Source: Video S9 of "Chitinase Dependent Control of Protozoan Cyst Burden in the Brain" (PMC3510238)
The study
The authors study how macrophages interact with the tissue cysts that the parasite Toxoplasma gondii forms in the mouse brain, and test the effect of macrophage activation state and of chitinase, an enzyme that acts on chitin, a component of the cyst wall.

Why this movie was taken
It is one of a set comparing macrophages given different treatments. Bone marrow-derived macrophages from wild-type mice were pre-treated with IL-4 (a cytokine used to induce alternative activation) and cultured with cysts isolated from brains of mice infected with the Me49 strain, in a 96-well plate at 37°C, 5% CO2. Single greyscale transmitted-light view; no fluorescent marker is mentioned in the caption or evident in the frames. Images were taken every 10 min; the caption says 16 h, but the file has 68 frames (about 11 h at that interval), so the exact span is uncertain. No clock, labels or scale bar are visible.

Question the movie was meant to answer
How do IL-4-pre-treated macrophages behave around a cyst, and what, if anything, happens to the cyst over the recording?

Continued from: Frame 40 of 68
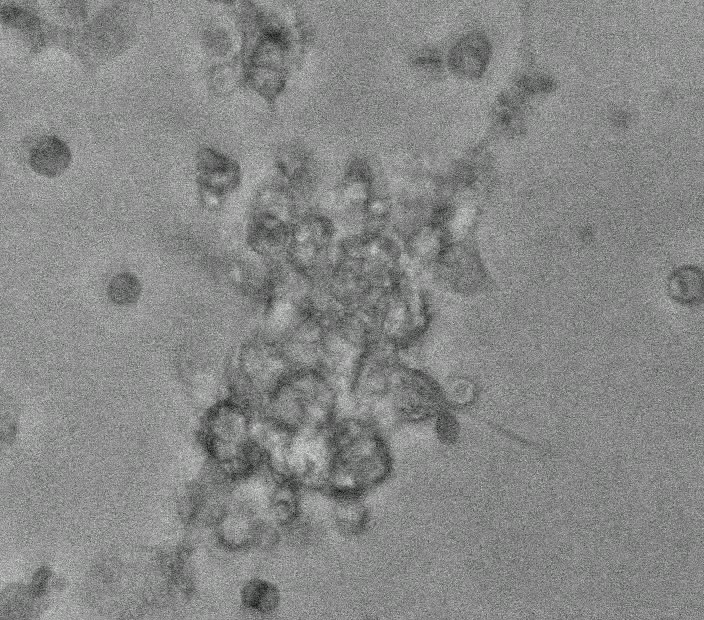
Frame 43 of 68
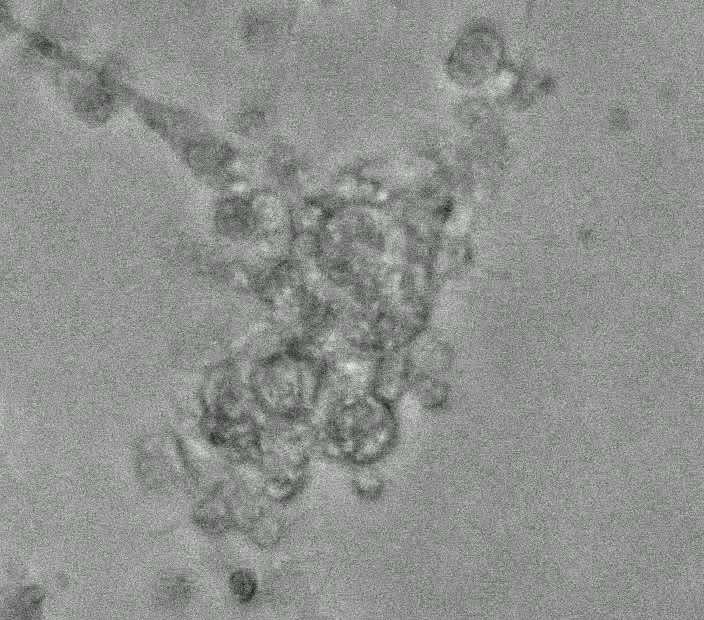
The macrophages are shifting their pull toward the upper end of the cluster. The hair-thin lower process disappears within one frame and its wedge-shaped cell shortens to small rounded bodies, so that reach was brief. A macrophage with branched processes then appears from the upper corner and, one frame later, a long, thick cell body spans from there to the cluster's shoulder. Such speed fits fast elongation along an existing adhesion, though two cells joined end to end could look alike. Another cell above extends a fine process to the upper edge and loses it again, while the captured wedge flattens into the flank.

The lowest lobe rounds into a sphere with a continuous thin rim and granular content, wider than nearby free round cells. Its crescent was therefore probably part of this rim rather than a wrapping macrophage. A swollen, loaded macrophage or a small cyst both fit. The neighbouring lobe's pale interior comes and goes, and I see no identifiable wall breach or parasite release.

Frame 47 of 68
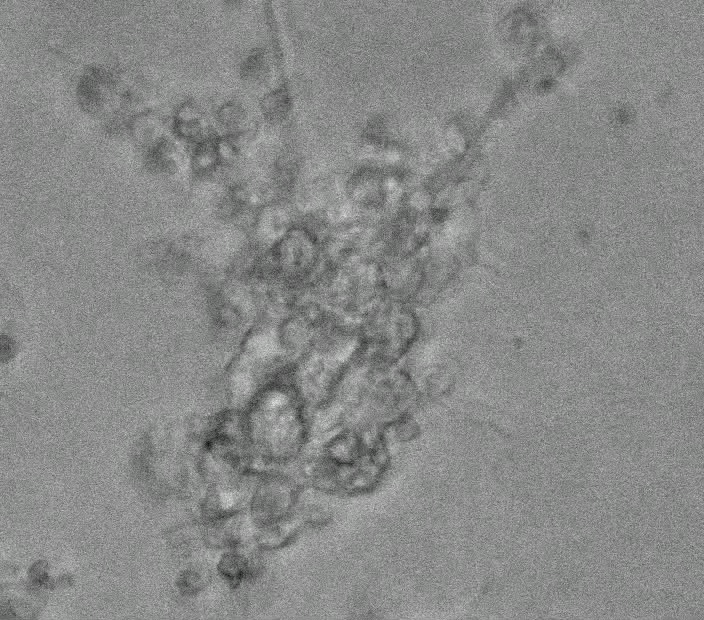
The macrophages are exchanging one upper anchor for another while the mass stretches lengthwise into looser, vacuole-rich bodies. The long cell body reaching the shoulder thins, then breaks up late in the interval into several small rounded bodies, leaving only a faint strand. This favours my alternative of several cells joined end to end, though fragmentation of a dying cell is possible. At the opposite shoulder, cells line up into a taut strand, and a long, thin process becomes clear between the two. Contact remains selective: a free macrophage appears beside the flank, elongates and moves away without visibly attaching.

The lowest lobe loses its spherical outline as an inner ring-like compartment appears and dark-rimmed structures rearrange. Such mobile contents favour a vacuolated macrophage over an intact cyst. Its neighbour becomes a pale-centred oval, probably through vacuole swelling. The large granular patch higher in the mass is no longer distinct, which could mean covering, dispersal or uptake; no wall breach or parasite release is identifiable.

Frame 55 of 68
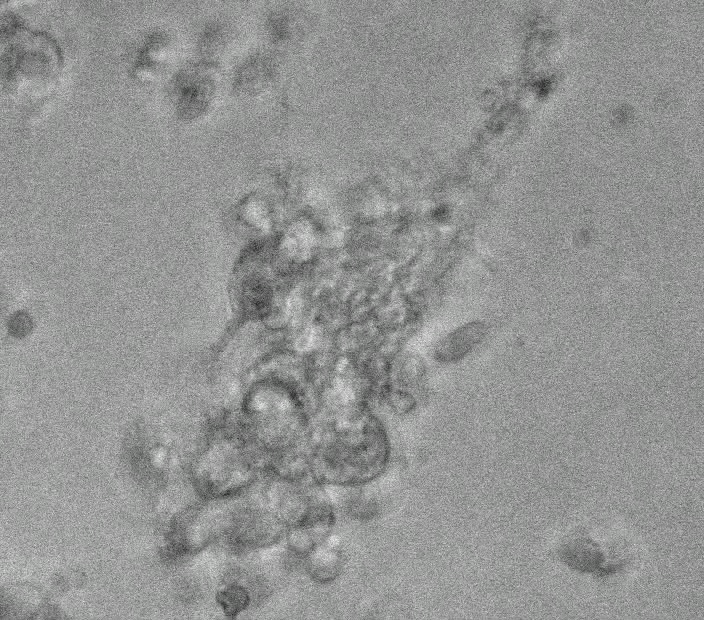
The macrophages let go at one upper shoulder and gather more cells at the lower end, so the cluster's tension is being redistributed. The clump at that shoulder separates within two to three frames and stays apart as rounded cells. The opposite strand holds but becomes a looser chain of small bodies, consistent with several cells joined end to end. The long process between them carries rounded bodies near the mass late in the interval, then can no longer be traced one frame later. A dark macrophage with a tail appears on the flank below the lost shoulder, while broad, pale-centred cells spread beneath the mass.

The lowest lobe loses its ring-like compartment, briefly blends with its neighbour, then regains a smooth rim around granular contents. This recovery weakens my inference of mobile vacuoles; focus may have contributed, and a small cyst remains possible. Its pale-centred neighbour persists. Finely granular, foamy material is again distinct higher up, so its loss was not lasting; I see no identifiable wall breach or parasite release.

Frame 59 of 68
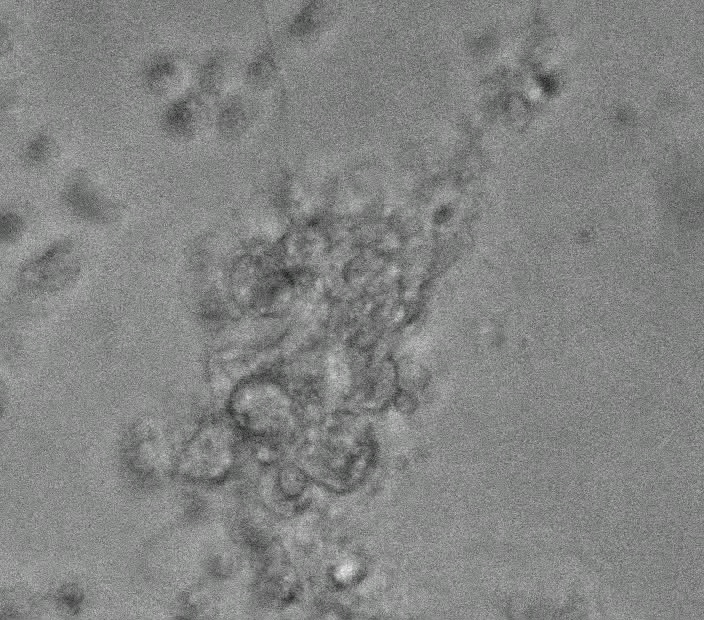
The macrophages are rearranging mainly at the lower end, where the broad, pale-centred cells give way to a loose column of rounded bodies trailing away from the mass. Weakening adhesion could explain this, though new traction below is possible. The side lobe also draws outward and meets a neighbouring cell. Capture stays selective: a long macrophage process reaches toward this side and is gone one frame later, while the free cell on the opposite flank is no longer visible there. The dark tailed macrophage loses its tail and rounds up into the cluster, and faint strands later cross that flank, probably stretched cell margins.

The lowest lobe keeps a smooth rim until the last interval, when it narrows and a dark inner fold appears; vacuole rearrangement, overlap or cyst deformation could all do this. Its pale-centred neighbour persists, as does the foamy material above. The long upper process is faintly traceable again, so its earlier loss was probably a focus effect. I see no identifiable wall breach or parasite release.

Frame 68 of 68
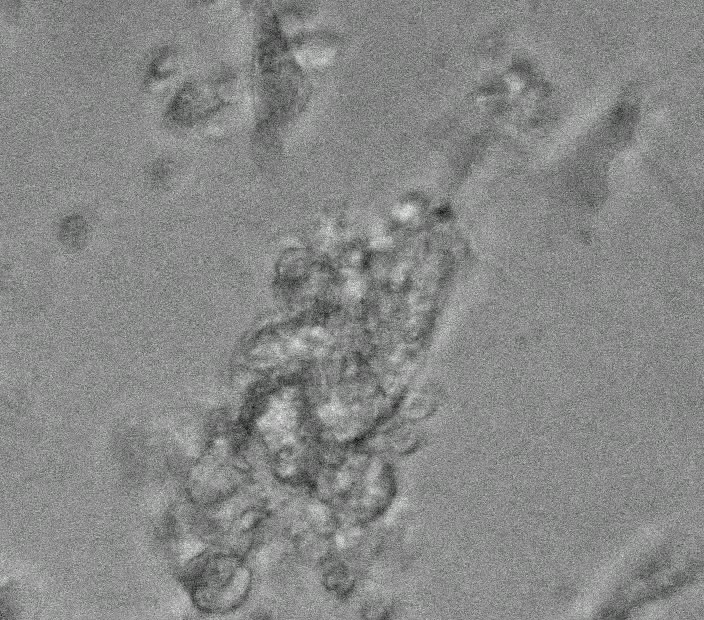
The macrophages finish still bound to the granular material, now pulled into a narrower, oblique mass. Along one flank they form a long, taut edge running from the upper strand, which still holds, toward the lowest lobe; cells stretched and aligned under actomyosin tension would explain it. The long process at the other shoulder shows clearly once, then cannot be traced again, so that link probably let go. Below, the loose column thins before rounded, vesicle-filled cells extend the mass again, ending in a rimmed round body. Large, spread macrophages arrive nearby but remain apart.

The lowest lobe rounds up again, so the fold I noted was transient and not lasting cyst damage. Its pale-centred neighbour ends elongated inside a thick dark rim, which fits a deformable, vacuolated macrophage better than an intact cyst.

Overall, this movie shows sustained, changing engagement, with granular material persisting. I see no identifiable wall breach or parasite release, but hidden damage or uptake cannot be excluded.

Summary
Macrophages crawl on actin protrusions, grip targets through adhesions and pull by actomyosin contraction. Together they can therefore strain an object too large for one cell to engulf. At 10 min per frame, they already surround a large granular body, probably a bradyzoite-filled cyst, at the start. More arrive within 1 h (frame 7). At about 2 h the granular body abruptly narrows and pale spaces open around it (between frames 12 and 13). By 3.3 h (frame 21) it has given way to an open mosaic of granular patches and rounded, vesicle-filled cells held between spindle-shaped anchors. Those anchors release near 4.3 h (frame 27), and the lower flank briefly draws in (frames 28–29). From about 5 to 8 h (frames 31–47), cells swap holds and the mass stays longer than at the start, with large vacuole-bearing bodies at its lower end. By about 11 h (frame 68), it is a narrow, oblique aggregate with granular material still in it. If the recording lasted 16 h, these times stretch by nearly half; two companion files with a 16 h caption hold only 87 frames, so that length may be nominal.

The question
This movie answers it partly. The behaviour is clear: IL-4-pre-treated macrophages gather, stay engaged for hours, and rearrange the mass, although individual contacts are often brief (frames 1, 7, 21, 30, 40, 68). The coherent granular body is lost by frames 20–21 and does not return as one body. That fits progressive dismantling and uptake, but macrophages moving over and between the material could look similar.

The companion movies help. A cyst without macrophages stays round and sharply bounded throughout (Video S2), and one with LPS/IFN-γ-treated macrophages stays a large rounded body (S8). With untreated macrophages, a smooth-edged cyst becomes a similar mosaic of rounded cells (S6). Where chitinase-pretreated cysts are cultured with macrophages, a cyst bursts into a visible cloud of small bodies (S3); no such cloud appears here. With fluorescent parasites, the cyst signal breaks into scattered patches among macrophages (S10). These make loss of the cyst here more likely than one view alone would, probably by piecemeal dispersal and not open bursting, but no wall opening or engulfment is directly visible. With single examples, and a similar outcome without IL-4, the loss cannot be credited to IL-4 or chitinase.

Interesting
Anchors, taut strands and sudden recoil (frames 21–30) suggest that macrophages load the mass mechanically, perhaps helping enzymes weaken the wall. In other work, cysts lacking the wall glycoprotein CST1 break easily under mechanical stress [PMC3873430]. I am fairly sure of the pulling, but unsure that it damages the cyst. Traction force microscopy and myosin inhibition, with a fluorescent wall lectin, would test this.

Rimmed bodies about twice as wide as free round cells appear at the lower end (frames 30, 43). They could be macrophages loaded with cyst material, fused giant cells, which IL-4 promotes and which take up large targets better [PMC4675895], or small cysts. My confidence in any one is low. Mixing two differently labelled macrophage populations with fluorescent bradyzoites, plus nuclear and wall stains, would separate these.

Some macrophages touch and leave while others stay (frames 35–47). Contact may depend on local cyst signals, already attached cells or differences in activation. The selectivity is visible, but its cause is a guess. Tracking cells carrying an arginase-1 reporter around cysts, wall-coated beads and inert beads would test it.

